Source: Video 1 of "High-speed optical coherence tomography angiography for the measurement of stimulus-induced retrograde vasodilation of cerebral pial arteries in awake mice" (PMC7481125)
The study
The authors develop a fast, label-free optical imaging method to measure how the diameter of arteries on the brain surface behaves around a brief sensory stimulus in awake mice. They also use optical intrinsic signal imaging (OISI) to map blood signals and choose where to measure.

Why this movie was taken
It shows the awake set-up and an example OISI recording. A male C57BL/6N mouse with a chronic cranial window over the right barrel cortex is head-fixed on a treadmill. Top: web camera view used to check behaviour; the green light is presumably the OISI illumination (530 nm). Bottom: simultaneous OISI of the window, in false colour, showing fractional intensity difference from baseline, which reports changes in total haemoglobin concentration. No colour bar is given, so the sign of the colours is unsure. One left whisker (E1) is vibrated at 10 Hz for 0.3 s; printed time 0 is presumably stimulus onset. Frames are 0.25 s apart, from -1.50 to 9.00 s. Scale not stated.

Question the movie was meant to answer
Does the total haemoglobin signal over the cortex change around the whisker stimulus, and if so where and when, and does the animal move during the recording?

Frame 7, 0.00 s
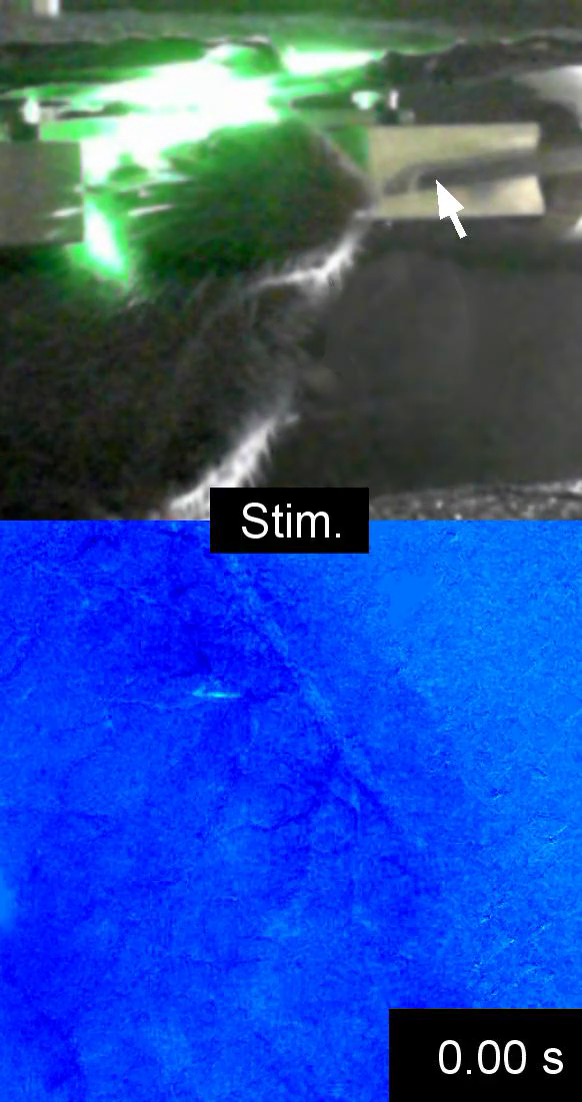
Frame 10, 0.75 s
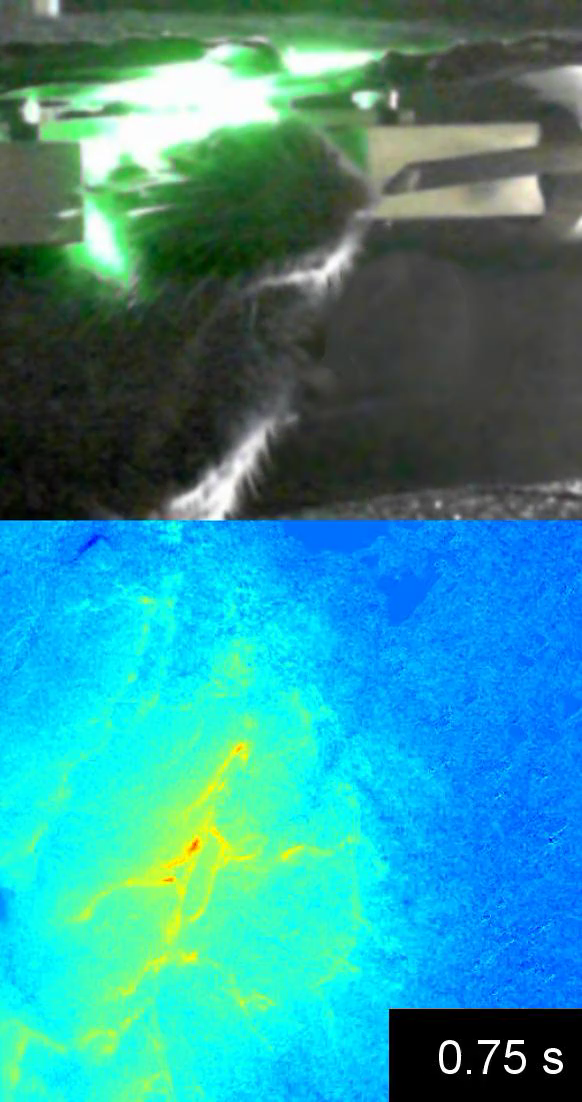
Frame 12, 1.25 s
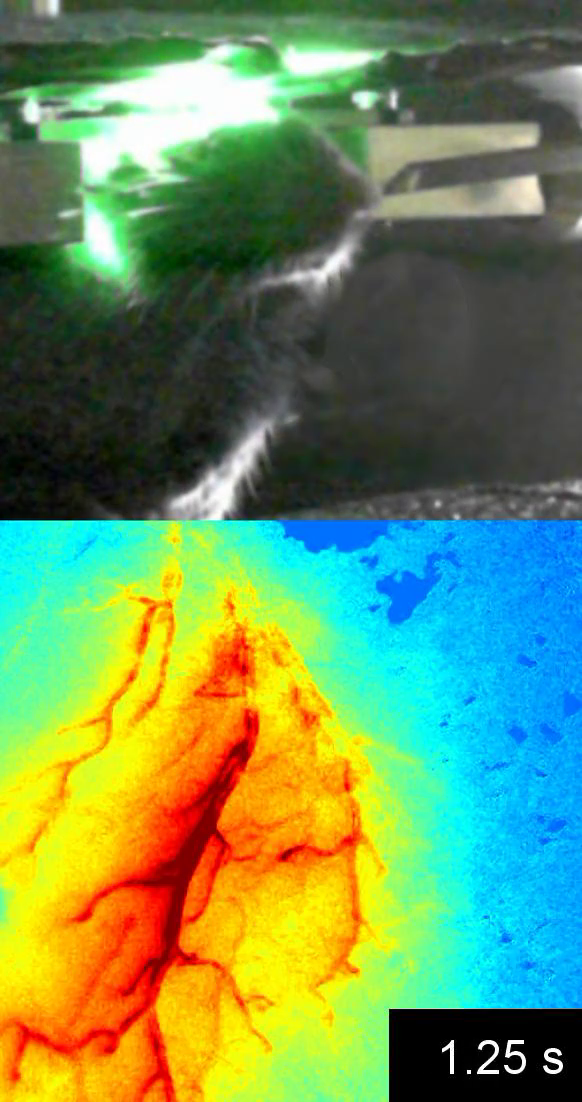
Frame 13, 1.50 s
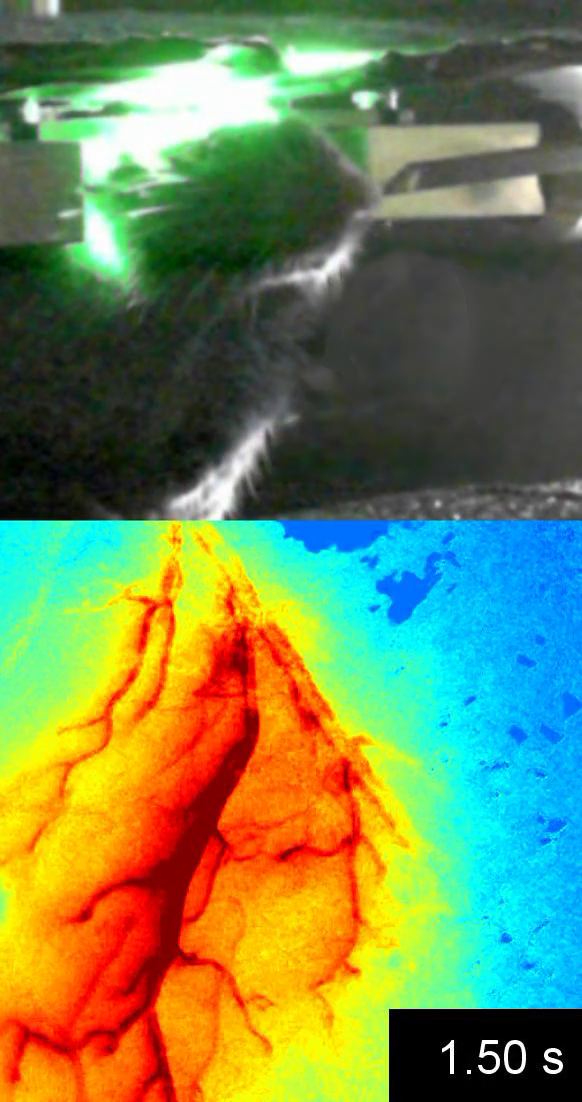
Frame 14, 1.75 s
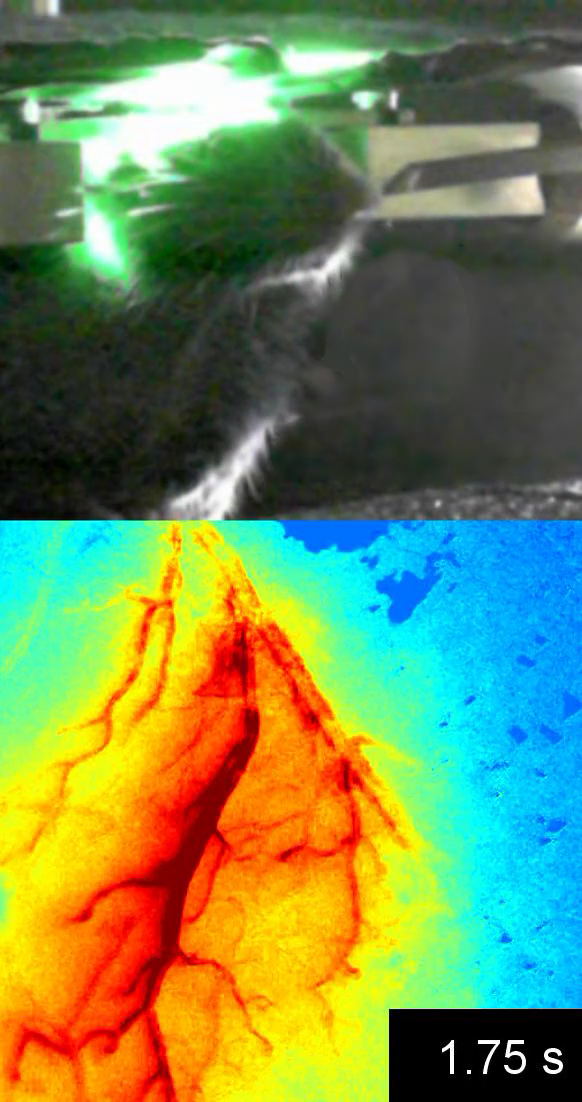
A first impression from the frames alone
A fixed ring-shaped blood-signal focus recurs about every 2.5 s and often precedes a wider tissue rise. Frames show: the focus appears at about -1.25 s and again at 3.50, 6.00 and 8.50 s at one site. It starts as a small arc or ring with a weaker core, and a halo follows over 0.25 to 0.75 s. After the last three onsets, wider tissue turns upward (about 4.00, 6.50 and 8.75 to 9.00 s). Before the stimulus the halo forms but the wider tissue keeps falling. A 2.5 s rhythm would place a hidden event near 1.0 s. Established knowledge: vasomotion in awake mice is usually slower (0.05 to 0.25 Hz). Inference: a rise confined to an annulus is what a vessel seen end-on would give when it dilates, because blood replaces tissue only at its rim. This could be a penetrating arteriole with its own pacemaker-like rhythm that starts local refilling. Aliased pulsation or axial brain motion at a diving vessel could also produce it.

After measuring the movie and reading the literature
A pulsing blood-volume spot in whisker cortex
In one 10.5-second recording from one awake mouse, a small fixed spot in whisker cortex filled with blood four times outside the whisker response, three of them about 2.5 seconds apart and slightly ahead of nearby tissue, and it was also among the early places to fill and empty when the whisker was shaken.

In one record from one mouse, a small patch of cortex fills with blood repeatedly outside the whisker response. It lies beside the main trunk, between two side branches that converge on it. It brightens as an open ring before the stimulus and near 3.5, 6.0 and 8.5 s: 4 of 4 reported events are present. Only two intervals can be measured directly, about 2.3 and 2.6 s, so a steady rhythm is suggestive.

The tests that would name the cause could not be run: there is no neural trace, vessel image, full-rate data, unstimulated record or second animal with this imaging.

The events are not noise. The weakest rise (0.28 points above surround) exceeds the best of 1,500 other sites in the same windows (0.126); the windows were chosen at the focus, but a window-free measure also ranks it first (0.190 against 0.121). The shape repeats (correlations 0.78-0.90), raw green shows it, and image shifts are 0.1 px or less. It is not wholly alone: a weaker site recurs partly, and the near surround and trunk fit similar frequencies.

The same patch responds early to the whisker. Its half-rise and half-fall precede those of about 99% of responding pixels, in the one evoked response available. Other measures are less kind: 5.2% of pixels have reached a larger share of their peak at 0.5 s, and the largest early rise is elsewhere. It is among the earliest sites, not the proven origin. I infer, without testing, a feeding arteriole or active column.

The first interpretation weakens in four ways. The ring is an incomplete C, perhaps a curled surface arteriole. The surround follows by 0.4-0.5 s in 3 of 3 late events, but a mixture of focal and distant traces explains two of three rings tested as well or better; the nearest favours a lag. No wider rise follows event 1. No hidden beat appears at 1.0 s.

Ordinary causes remain open. The paper's awake artery trace rebounds near 3.85 s (Fig. 3f), so the first late event may be stimulus ringing. Jaw, fur or paw shifts accompany at least three of four events, and fidgeting drives blood volume in awake mice.

The paper does not describe the focus. The nearest work I opened shows localized haemoglobin oscillations with phase gradients in human cortex near 0.1 Hz, and patchy vasomotion in awake mice at 0.05-0.25 Hz. What remains new is one faster example at an early-responding site.

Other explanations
1. Post-stimulus ringing (17% as the full account). For: awake diameter in Fig. 3f peaks near 1.5 s, dips near 3 s, peaks near 3.85 s, close to the focus (1.5, 3.25, 4.0 s). Against: brightening at -1.25 to -0.75 s precedes this stimulus, and the 6.0 and 8.5 s events are not damped. May explain the 3.5 s event.
2. Movement or whisking (15%). For: some face, fur or paw shift accompanies 3 of 4 events: paw at -1.25 and -1.0 s, jaw and fur at 3.25-3.75 s, jaw at 9.0 s. Against: the 3.25 s shift coincides with the upturn instead of preceding it; the 9.0 s shift follows onset; no jaw shift marks 6.0 s, although small paw changes do occur there. About 3 distinct camera images per second, so whisking is unresolved.
3. Aliased heartbeat or breathing (5%). Seven raw frames are averaged per 0.25 s. My own calculation: a 3.6 Hz signal would be cut to about 11%, so 0.6 points needs about 5% raw swing. Not excluded without raw frames.
4. Lateral or axial motion (3%). Lateral shifts 0.1 px or less; one-signed signal. Axial motion not measured.
5. Colour-map or compression artefact (2%). Present in raw green.
6. Something else, such as a window-related or damaged site (3%).

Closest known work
Nearest: PMC6099526 (opened): human cortex, slow haemoglobin oscillations near 0.1 Hz in localized regions with their own frequencies and continuous phase variation, read as local waves near 1 mm/s. Same: local oscillation with phase gradient. What is left as new: one mouse example, faster (about 0.4 Hz, from two intervals), at a site that also responds early to the whisker.
PMC12361817 (opened): awake mouse, 0.05-0.25 Hz, arterial-wall origin, transient and patchy. Slower; no ring or evoked origin in the passages read.
PMC12159494 (opened): rat, travelling waves near 0.1 Hz between penetrating vessels, 0.1-0.8 mm/s; LPS inflammation, larger scale.
PMC4922613 (opened): awake mouse 530 nm imaging splits into local and global components, like the mixture here; no spontaneous fixed focus in the passages read.
PMC11023696 (opened): awake mouse spontaneous dilations every 15.8 s, half-width 1.6 s; about six times rarer.
PMC7758068 (opened): whisking and fidgeting are primary drivers of awake blood-volume signals; supports rival 2.
PMC10592480 (opened): resting haemodynamics follow neural activity; supports a neural driver in general.
PMC12096159 (opened): vasomotion at 0.04-0.13 Hz.
PMC7495356 (opened): whisker-evoked intrinsic imaging; no such focus in the passages read.

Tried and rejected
- Hidden event near 1.0 s: unsupported, local contrast falls there.
- True outward propagation: not separable from a two-component mixture.
- Focus as the single start of the evoked response: not supported by the 0.25-0.5 s rise or fraction-of-peak measures.
- Lateral motion: shifts 0.1 px or less.
- Colour-inversion artefact: same sequence in raw green.
- Global 0.4 Hz rhythm: left field fits 0.19 Hz and upper left 0.17 Hz, but the near surround (0.39 Hz, R2 0.76) and trunk (0.45 Hz, R2 0.88) are close to the focus rate, so it is regional, not confined to the spot.
- Other foci: next strongest (311,105) shows no recurrence; (231,171) recurs partly.
- Repeat in other movies: both are OCT.

